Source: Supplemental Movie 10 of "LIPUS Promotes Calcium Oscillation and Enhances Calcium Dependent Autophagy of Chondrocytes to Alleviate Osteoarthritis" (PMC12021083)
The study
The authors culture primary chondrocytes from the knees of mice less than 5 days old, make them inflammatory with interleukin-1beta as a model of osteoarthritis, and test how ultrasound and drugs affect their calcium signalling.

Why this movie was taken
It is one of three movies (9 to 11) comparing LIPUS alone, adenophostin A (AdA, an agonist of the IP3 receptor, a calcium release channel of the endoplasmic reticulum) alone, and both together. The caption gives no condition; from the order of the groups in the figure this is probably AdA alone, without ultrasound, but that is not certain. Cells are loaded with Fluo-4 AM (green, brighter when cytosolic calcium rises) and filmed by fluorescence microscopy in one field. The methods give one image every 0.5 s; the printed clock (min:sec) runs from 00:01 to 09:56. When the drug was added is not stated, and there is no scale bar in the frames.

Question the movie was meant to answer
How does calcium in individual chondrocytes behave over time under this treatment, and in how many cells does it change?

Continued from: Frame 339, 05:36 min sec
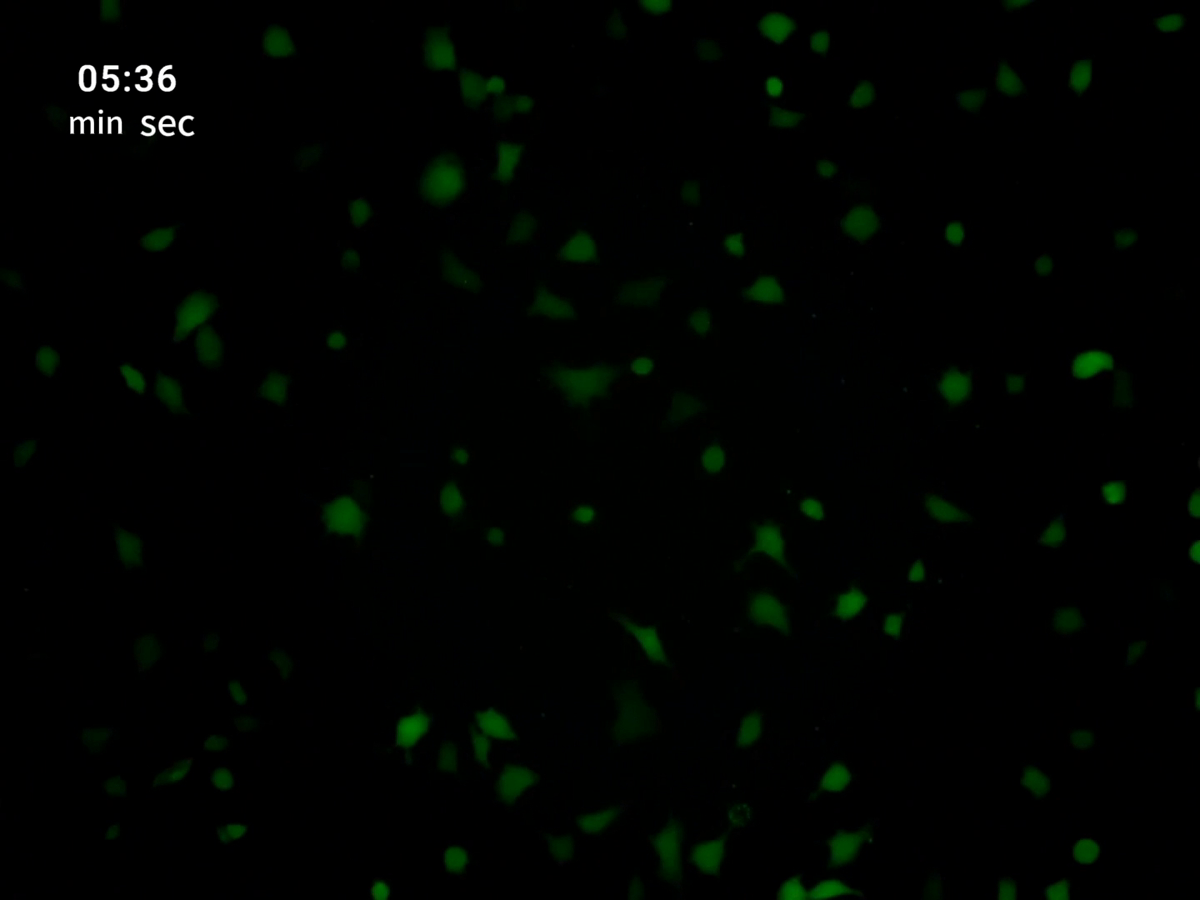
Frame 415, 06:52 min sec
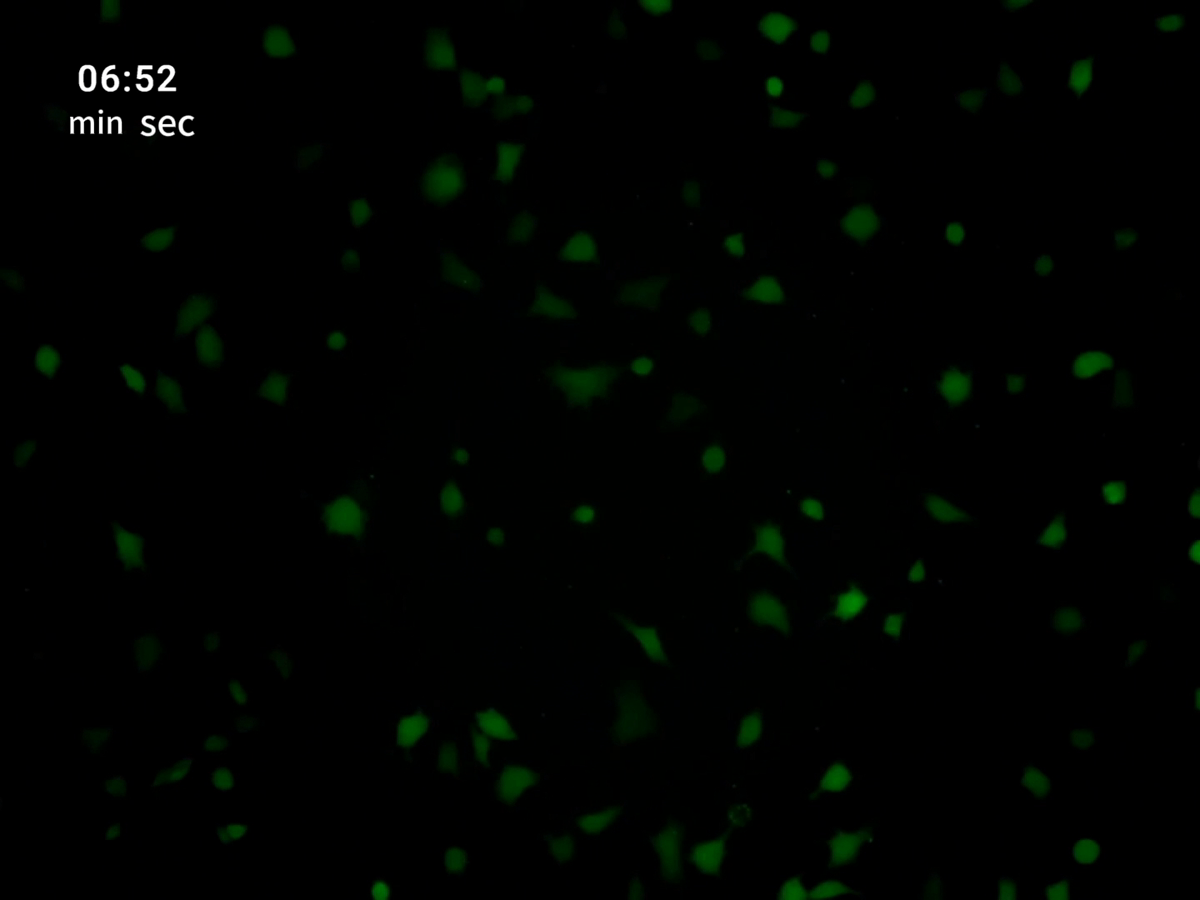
Chondrocytes keep starting new calcium transients while others finish theirs. The largest is in a big rounded cell at the upper left of centre, whose Fluo-4 signal peaks near 06:00 at more than twice its level two minutes earlier and is mostly cleared by 06:52. A spread cell at the left, below mid-height, jumps within about 15 s, peaks near 06:12 and has lost about half its rise by 06:52. A cell right of centre in the lower half, which rose once near the start, rises again from about 05:50 and is still at its maximum at 06:52. A rounded cell at the far left climbs slowly throughout, and an elongated cell near the top right brightens while its neighbour dims. A triangular cell at the right starts to rise at the end.

In the touching pair at the upper left, the upper cell returns to its resting level by about 06:35 while its partner barely changes. Contact therefore does not oblige neighbours to share a calcium change here, consistent with weak or closed gap-junction coupling. The bean-shaped cell at the right also settles.

The differences in speed suggest different mixtures of store release and entry between cells. Rises of over 30 s suggest prolonged release or store-operated entry, but the scatter still fits spontaneous activity or patchy AdA action.

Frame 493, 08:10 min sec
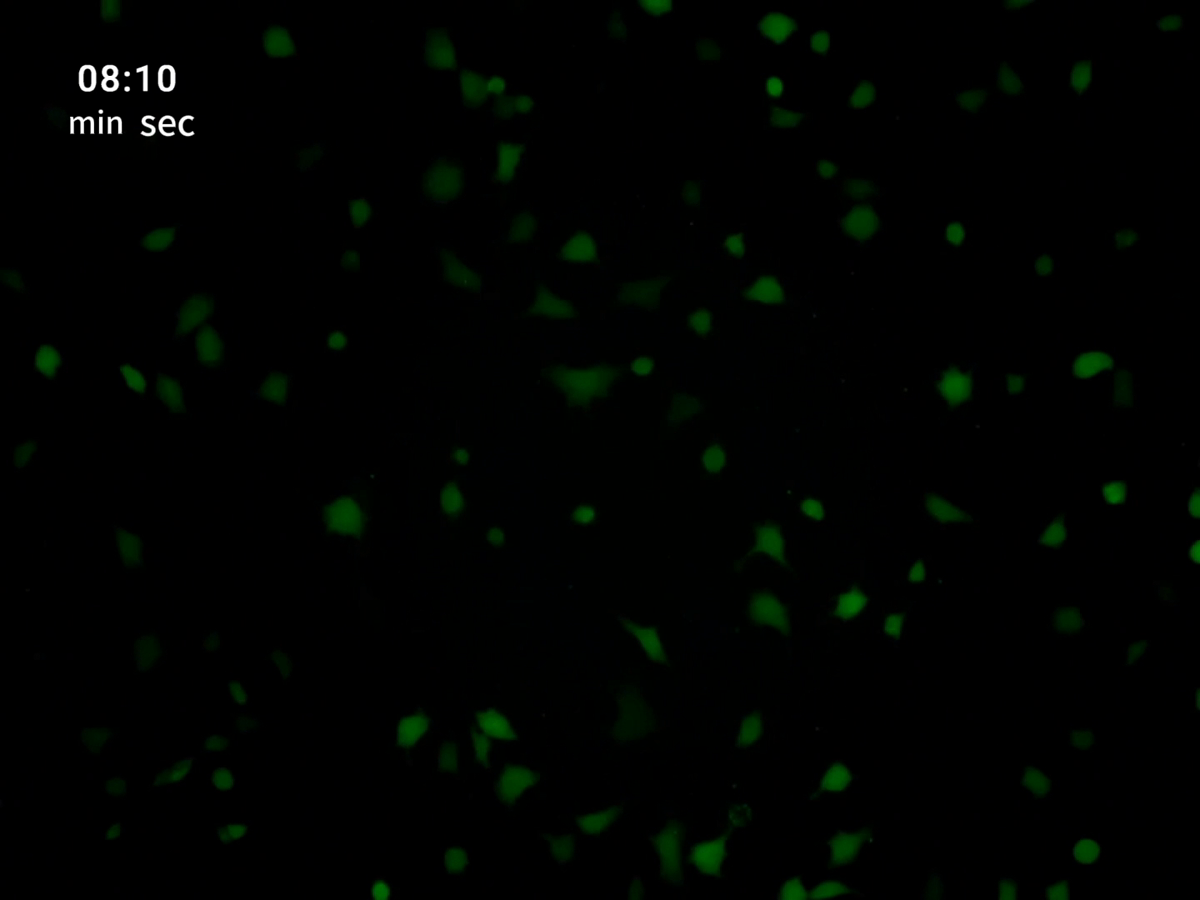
Most chondrocytes that rose in the last interval are now clearing their calcium. The spread cell at the left falls smoothly and is back near its resting level by 08:10, and the large rounded cell at the upper left of centre completes its fall by about 07:40. The cell right of centre in the lower half stays high until about 07:30, then eases, and its thin processes fade with it. Its signal was above half its rise for nearly two minutes, longer than a single brief release would easily explain, so repeated IP3 receptor release or store-operated entry probably sustained it. The triangular cell at the right peaks near 07:05 and falls sooner.

The rounded cell at the far left does not recover: it peaks near 07:30 and remains at about twice its earlier level at 08:10. Continued entry balanced by the pumps could set such a new plateau.

By 08:10 the faint spread cell at the upper right, just above a large round one, has risen again from near invisibility, so it had kept its dye and simply held low calcium. A small cell above the centre also brightens, and the spread cell near the bottom edge rises a second time. Activity remains scattered, still giving no sign of a population-wide drug response.

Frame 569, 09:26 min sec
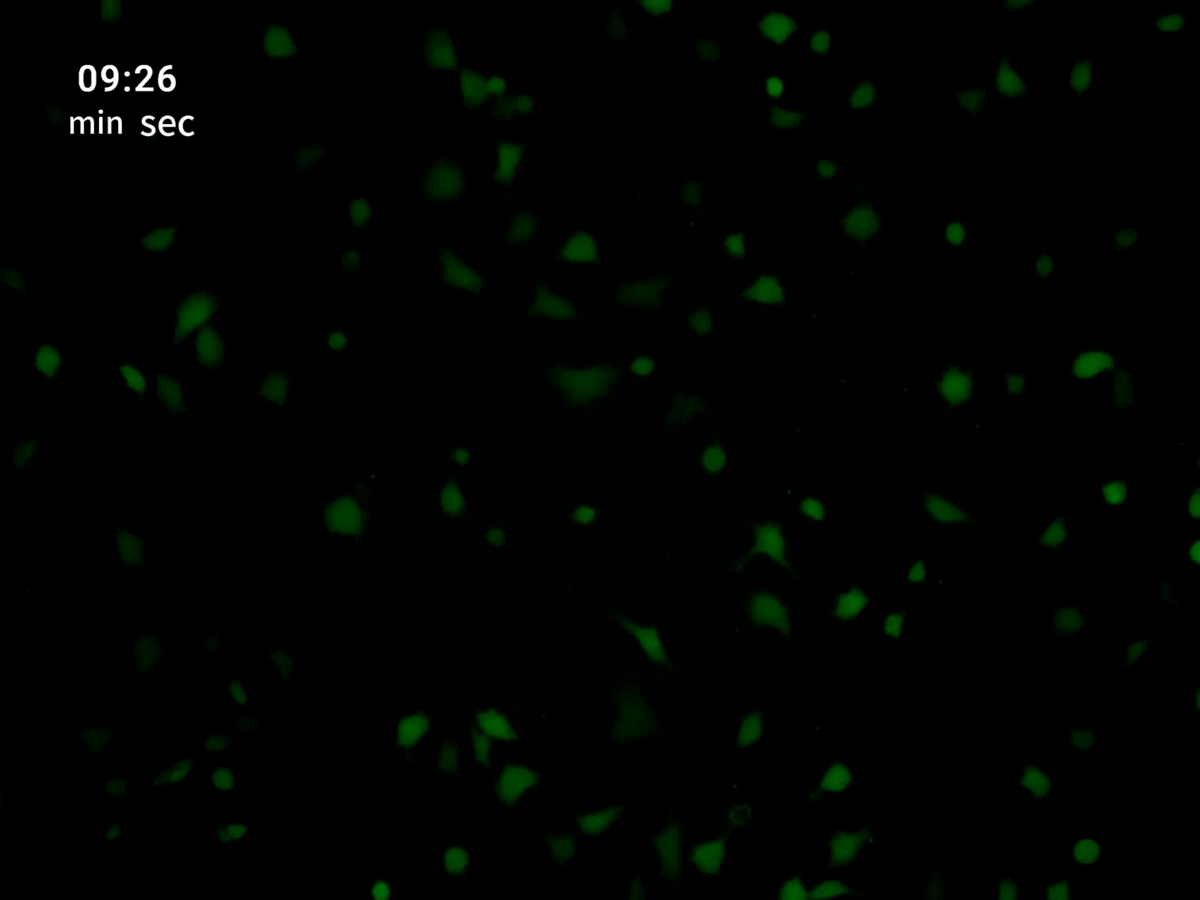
The touching pair of chondrocytes at the upper left now fire one after the other. The lower cell raises its calcium first, with Fluo-4 up by 08:23 and strongest around 08:35 to 08:48. As it declines, the upper cell starts to climb, more slowly, and is still rising at 09:26, its tapered lower end showing more clearly. The upper cell's rise begins roughly half a minute after the lower one's and reaches half its height about a minute later. Slow signalling between them, by released ATP or IP3 through gap junctions, could cause such a delay, but chance is as plausible: this is one pair, and earlier the upper cell rose alone. Other neighbours still do not follow.

Elsewhere, the spread cell above the large round one at the upper right falls back to near invisibility, so its reappearance was a second transient from low resting calcium. The small cell above the centre peaks near 08:20 and dims. At the lower right, a small narrow cell near the edge more than doubles its signal around 08:54, and a rounded cell not far from it fires a second, weaker transient. Near 09:26 a triangular cell near the top right rises again and the rounded cell near the lower edge starts its third transient. Most cells remain steady, so there is still no population-wide IP3 receptor response.

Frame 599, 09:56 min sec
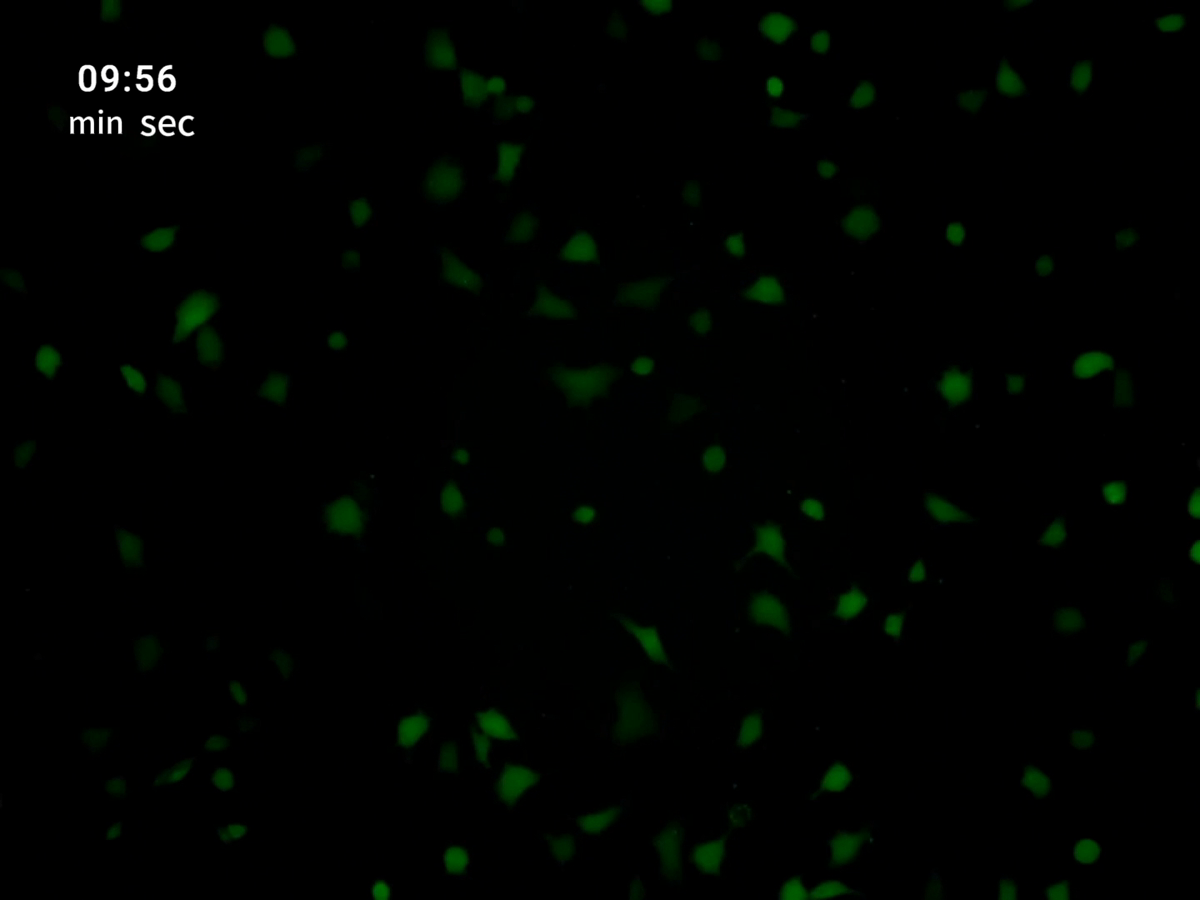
Chondrocytes are still starting transients as the recording ends. The rounded cell near the lower edge reaches the peak of its third transient near 09:42. The spindle-shaped cell at the upper left fires a third time, rising within a few seconds around 09:31 and staying up. A cell near the top right corner also rises again, close to the triangular cell that remains raised. The upper cell of the touching pair at the upper left keeps climbing until about 09:50, over a minute after its rise began, while its partner returns to its resting level. So long a rise probably needs repeated release or store-operated entry to offset the pumps.

Over nearly ten minutes, about a third of the cells that can be followed showed at least one clear transient, usually lasting about a minute at half height, and about a dozen repeated it. Firing was somewhat more frequent after the first three minutes, but came in unrelated cells and left the typical cell's signal unchanged. If AdA was present, it did not evoke a synchronous, population-wide IP3 receptor response here; poor entry into cells could explain that. Without a pre-drug baseline or untreated control, a modest drug effect cannot be separated from spontaneous activity, nor can this movie alone show what ultrasound adds.

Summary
Chondrocytes keep cytosolic calcium low by pumping it into the endoplasmic reticulum or out of the cell. Opening of IP3 receptors, or entry through the plasma membrane, raises it until the pumps recover. Here most cells kept a steady Fluo-4 signal for ten minutes, while scattered cells showed transients at their own times. The first rises came between about 00:10 and 01:20, and most had fallen by 02:10. A spindle-shaped cell at the upper left fired sharply at 02:24. The busiest stretch was 04:00 to 06:00, when the bean-shaped cell at the right, the upper cell of a touching pair at the upper left and a large rounded cell upper left of centre all rose. Some rises were long: a cell right of centre stayed up for nearly two minutes, and a rounded cell at the far left rose from about 06:00 and never recovered. The pair at the upper left fired in sequence from about 08:10, and its upper cell was still raised at 09:56. In about two thirds of completed transients the rise was faster than the fall, as expected if release or entry is followed by slower pumping. Activity did not spread across the culture as a wave.

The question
The movie answers this largely. Individual chondrocytes show unsynchronised transients, with a median width of about 60 s at half height (range about 17 to 150 s). About 35 of 101 cells fully inside the field fired at least once, counting rises of at least 40% of resting signal; about 40 at a 30% cut-off and 22 at 75%. Thirteen fired more than once. Firing was about twice as frequent after 03:00 as before, which is suggestive only. The movie cannot show that AdA caused these events, because the condition and time of addition are unknown. Spontaneous firing is also common: in human cartilage pieces roughly a quarter to a half of chondrocytes fired unprompted in 15 min (PMC5719003). Movies 9 and 11 are labelled for ultrasound, this one is not, which supports AdA alone. Chondrocytes in both also fire before the ultrasound label appears. Counted alike, about a third of cells fire in Movie 9 (probably ultrasound alone), about a third here, and just over half in Movie 11 (probably both). With one movie each, that is a hint that the combination does more, not proof. A strong, uniform response to AdA alone is argued against.

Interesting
1. Some cells repeat at intervals of minutes: a rounded cell near the lower edge peaks at 01:11, 05:09 and 09:42, and the upper-left spindle cell at 02:24, 05:01 and 09:43. The repeats are clear; slow store refilling between releases is a guess. Longer recordings with IP3 receptor block or calcium-free medium would test it.

2. The upper cell of the touching pair started about half a minute after its lower partner and reached half its height a minute later. ATP release or gap-junction signalling is possible, but the upper cell had risen alone near 05:04, and across the field near neighbours do not fire close together in time more often than expected by chance. Apyrase or a gap-junction blocker, with delays measured across many touching pairs, would test it.

3. The spread cell above a large round one at the upper right is nearly invisible at 06:52 and 09:56, yet rose at about 04:20 and 08:06. It probably has low resting calcium or little dye, so silent cells may be undercounted. A ratiometric dye, or ionomycin at the end, would reveal hidden loaded cells.

